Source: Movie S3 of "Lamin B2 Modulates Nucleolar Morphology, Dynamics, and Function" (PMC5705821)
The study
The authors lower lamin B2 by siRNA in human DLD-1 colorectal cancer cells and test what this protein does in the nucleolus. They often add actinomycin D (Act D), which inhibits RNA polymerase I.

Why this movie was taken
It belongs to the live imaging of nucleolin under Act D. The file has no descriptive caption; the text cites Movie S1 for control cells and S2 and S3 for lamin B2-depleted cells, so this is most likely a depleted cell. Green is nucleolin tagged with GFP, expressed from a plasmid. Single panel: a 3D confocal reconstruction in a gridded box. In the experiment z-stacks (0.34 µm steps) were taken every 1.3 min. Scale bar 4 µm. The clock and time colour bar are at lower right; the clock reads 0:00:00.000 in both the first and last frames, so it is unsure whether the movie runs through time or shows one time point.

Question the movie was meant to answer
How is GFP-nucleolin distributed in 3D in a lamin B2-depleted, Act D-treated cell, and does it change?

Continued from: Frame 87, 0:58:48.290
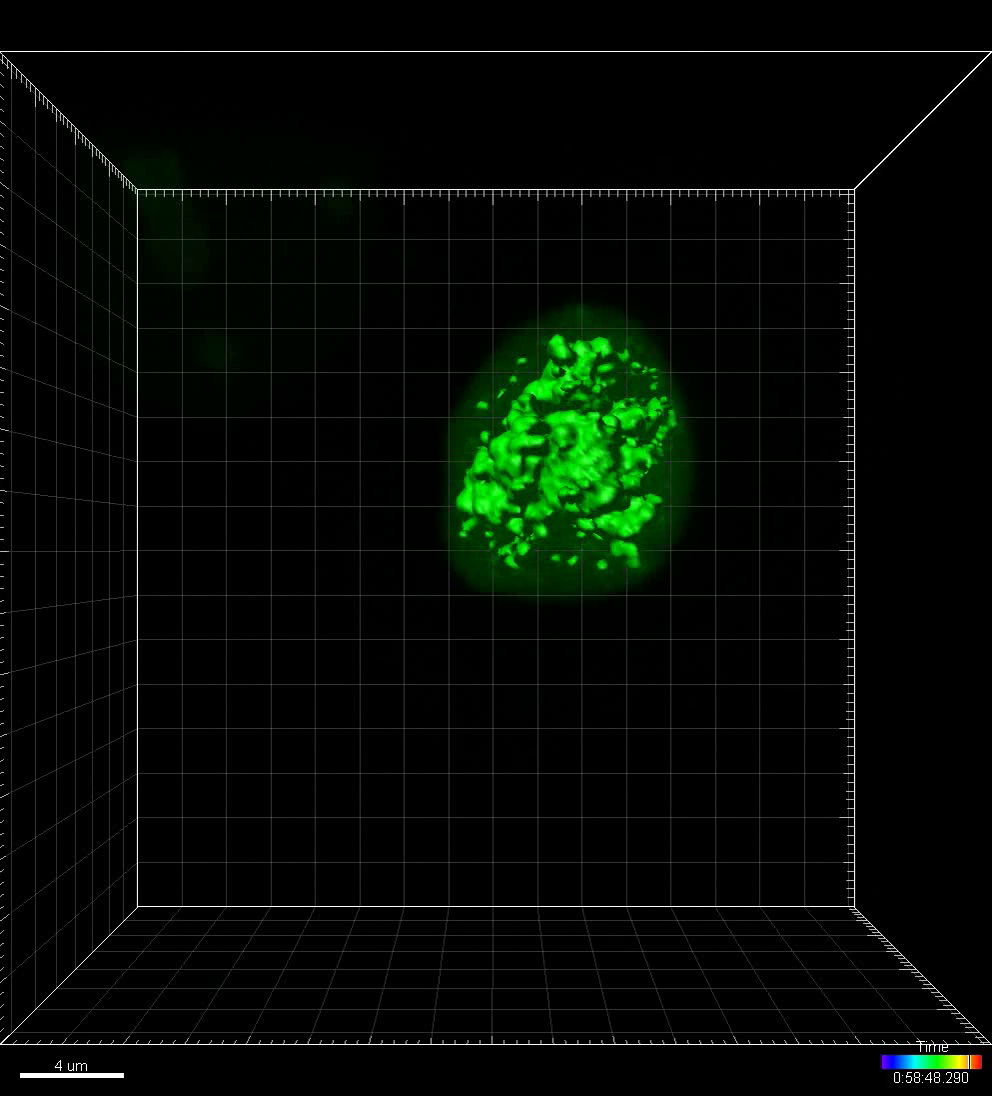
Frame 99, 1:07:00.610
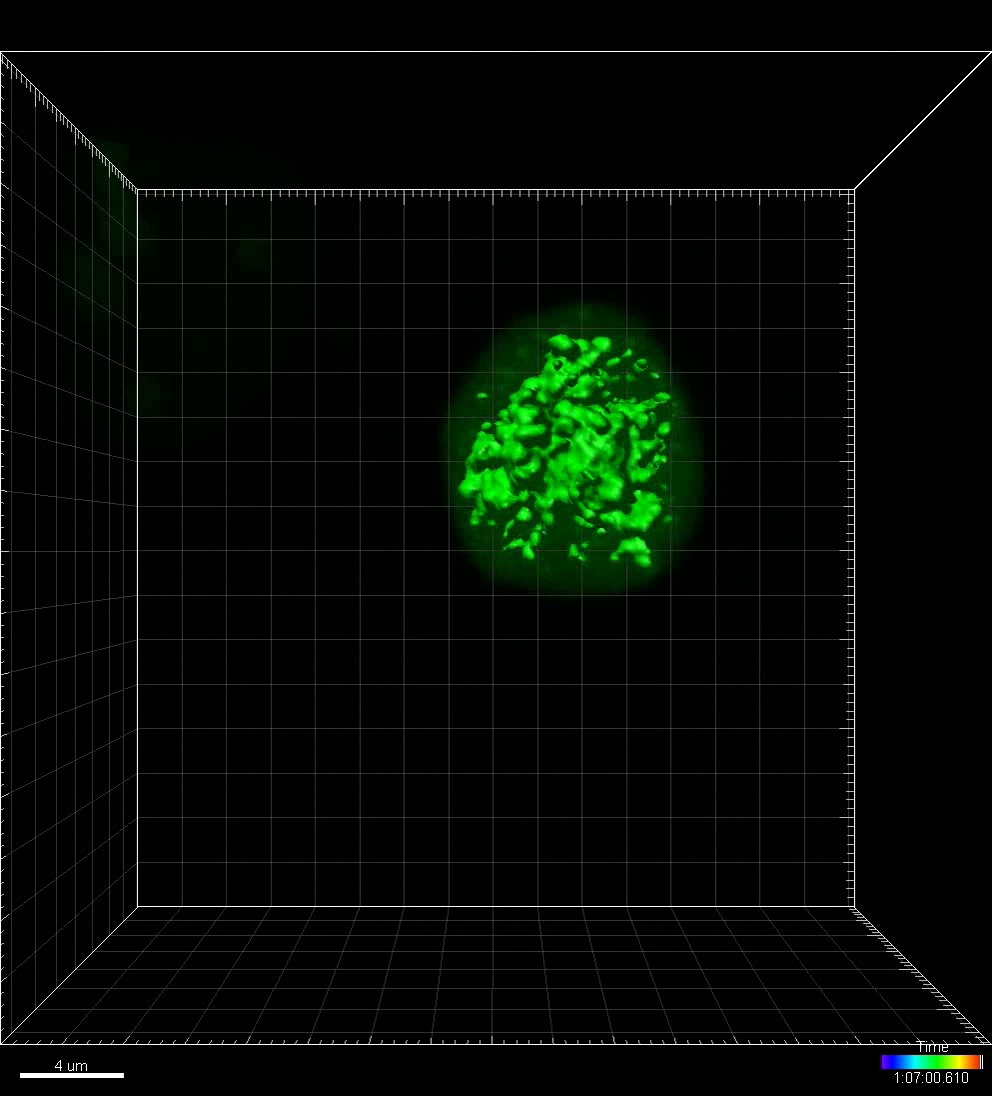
The nucleus nearly stops travelling and rounds up slightly over the last 8 min, and GFP-nucleolin is still dispersed at 67 min. Both long sides move by no more than about 0.3 µm, while the envelope fills out beside one pole and draws in near the other. Bodies near the trailing side shift by roughly 0.5 µm, which fits a small turn or roll. From about 1:02 the dim neighbouring nucleus moves away by about 3 µm within 4 min, its compact nucleolin bodies travelling with it, so it probably moves independently of this cell rather than with stage drift.

The elongated clump on the leading side turns irregular again, so the joining suggested at 59 min was not lasting fusion. Some flank specks drop out and the central mass looks more broken, but both changes are near the threshold flicker.

Nucleolin-rich bodies and a nucleoplasmic pool thus coexist for over an hour, without a compact nucleolus re-forming or the bodies fully dispersing. The companion movie of a probable control cell behaves differently: it keeps three compact nucleoli and loses most of its nucleoplasmic specks over a similar time. Persistent dispersal is therefore not the only outcome in this experiment, and lamin B2 loss may favour it, but one control cell cannot show this.

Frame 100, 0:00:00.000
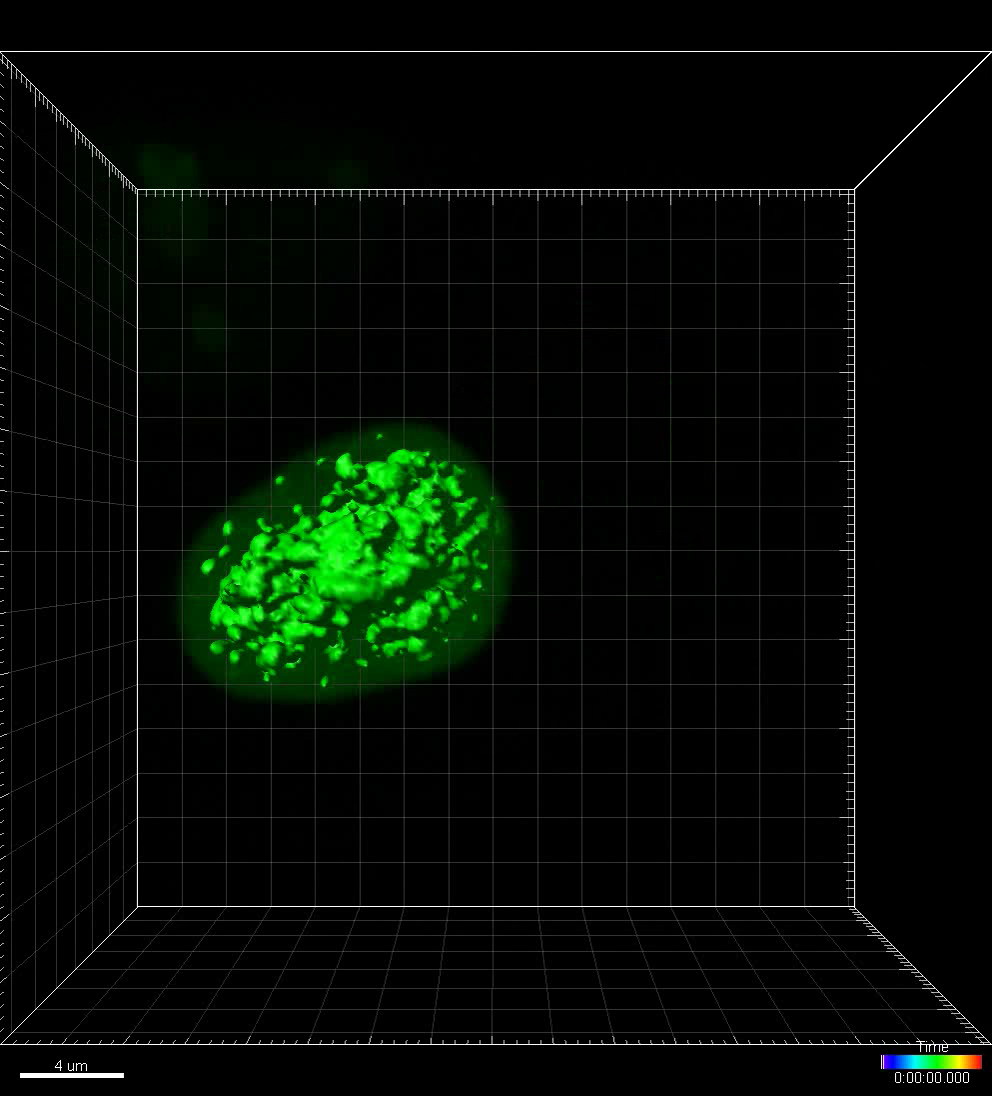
The clock has returned to zero and the nucleus is back in its opening position and shape, so the movie has restarted. This is not the nucleus springing back or nucleolin regrouping, and no new biological time has passed.

The return does allow a start-to-end comparison. Over 67 min the nucleus travelled about 10 µm and went from an oval about 13.5 µm long to a rounder outline of roughly 10 by 11 µm, with a projected area nearly a fifth smaller. It shortened from 13 to 10 µm roughly along its path while its bodies drew together by a similar proportion and rotated only a few degrees. The nuclear interior thus probably deformed with the envelope, though depth is unmeasured and some roll or tilt may contribute.

Nucleolin's distribution changed little beyond this. The bodies cover about 35% of the projected nucleus at the start and 32–35% in the last few minutes. Separate bodies fall from about 45 to 33, but in a smaller nucleus and with swings of several from one time point to the next. The nucleoplasmic pool barely dims, so bleaching looks minor. There is no clear net loss of nucleolin from the bodies; it began dispersed and remained so.

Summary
Nucleolin normally concentrates in nucleoli, where it binds nascent ribosomal RNA and exchanges with a nucleoplasmic pool. Act D blocks polymerase I, and treated DLD-1 cells expressing nucleolin-GFP show nucleoplasmic nucleolin speckles [PMC6165600]. Here GFP-nucleolin is already dispersed at 0 min: many irregular bodies surround a central mass, probably a remaining nucleolus, within a nucleoplasmic pool. That arrangement persists to 67 min, when the clock resets. Bodies flicker and bridges break and rejoin, but they cover about a third of the projected nucleus throughout, and I saw no lasting fusion, full dispersal or compact nucleolus. A much dimmer neighbouring nucleus holds its nucleolin in a few compact bodies.

The nucleus travels about 10 µm, fastest between 11 and 15 min, and nearly stops after 59 min. It shortens roughly along its path from 13 to 10 µm, mostly between 11 and 41 min, and ends as a rounder outline of about 10 by 11 µm. The bodies draw together by a similar proportion, keep their order through most of this and rotate only a few degrees, so the interior probably deforms with the envelope.

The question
This movie answers the question largely for this one cell. In 3D, GFP-nucleolin forms many scattered bodies, a larger central mass and a diffuse nucleoplasmic pool, and this pattern changes only in local detail and with nuclear shape. The frames at 0, 15, 41 and 59 min show it; the final frame at clock zero repeats the start. Release from nucleoli, if it happened, came before recording. The probable control (Movie S1) differs: three compact nucleoli persist and the rendered area of its other bodies falls by about 90% in some 68 min, although its nucleoplasmic signal also dims, so bleaching may exaggerate the loss. Movie S2, probably another depleted cell, stays dispersed for 32 min like this one. The contrast suggests that lamin B2 loss favours persistent dispersal. It rests on single cells; depletion is unconfirmed here, the surface threshold limits what counts as a real body, and the dim neighbour with compact bodies leaves plasmid overexpression as another cause. Untreated depleted cells are also needed.

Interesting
1. The bodies move and deform with the nucleus, keeping their order as it shortens by about a fifth. They may be confined between chromatin or bound to RNA; in Act D-treated DLD-1 cells, nucleoplasmic nucleolin speckles did not colocalise with tagged histone H2B [PMC6165600], which argues against simple binding to chromatin. I am fairly confident of the co-movement, less of the cause. Tracking bodies against labelled chromatin, with photobleaching to measure exchange, would test it.

2. The nucleus travels about 10 µm while shortening. Cytoskeletal pulling or whole-cell migration could drive this. Net movement is fairly certain, since the neighbouring nucleus moves differently. Some in-plane deformation is likely, because the bodies converge along the path while spreading slightly at right angles, but volume loss is uncertain because depth is unmeasured. The probable control nucleus also changes shape and loses a similar share of its projected area, so this need not reflect lamin B2 loss. Volume measurements with membrane and lamina markers, actomyosin inhibition and lamin B2 rescue would help.

3. Neighbouring bodies touch without lasting fusion, as at 59–67 min. They may be gel-like or kept apart by chromatin. My confidence is low because thresholding can create or break bridges. Raw intensity stacks at faster intervals, and half-body photobleaching, would test this.

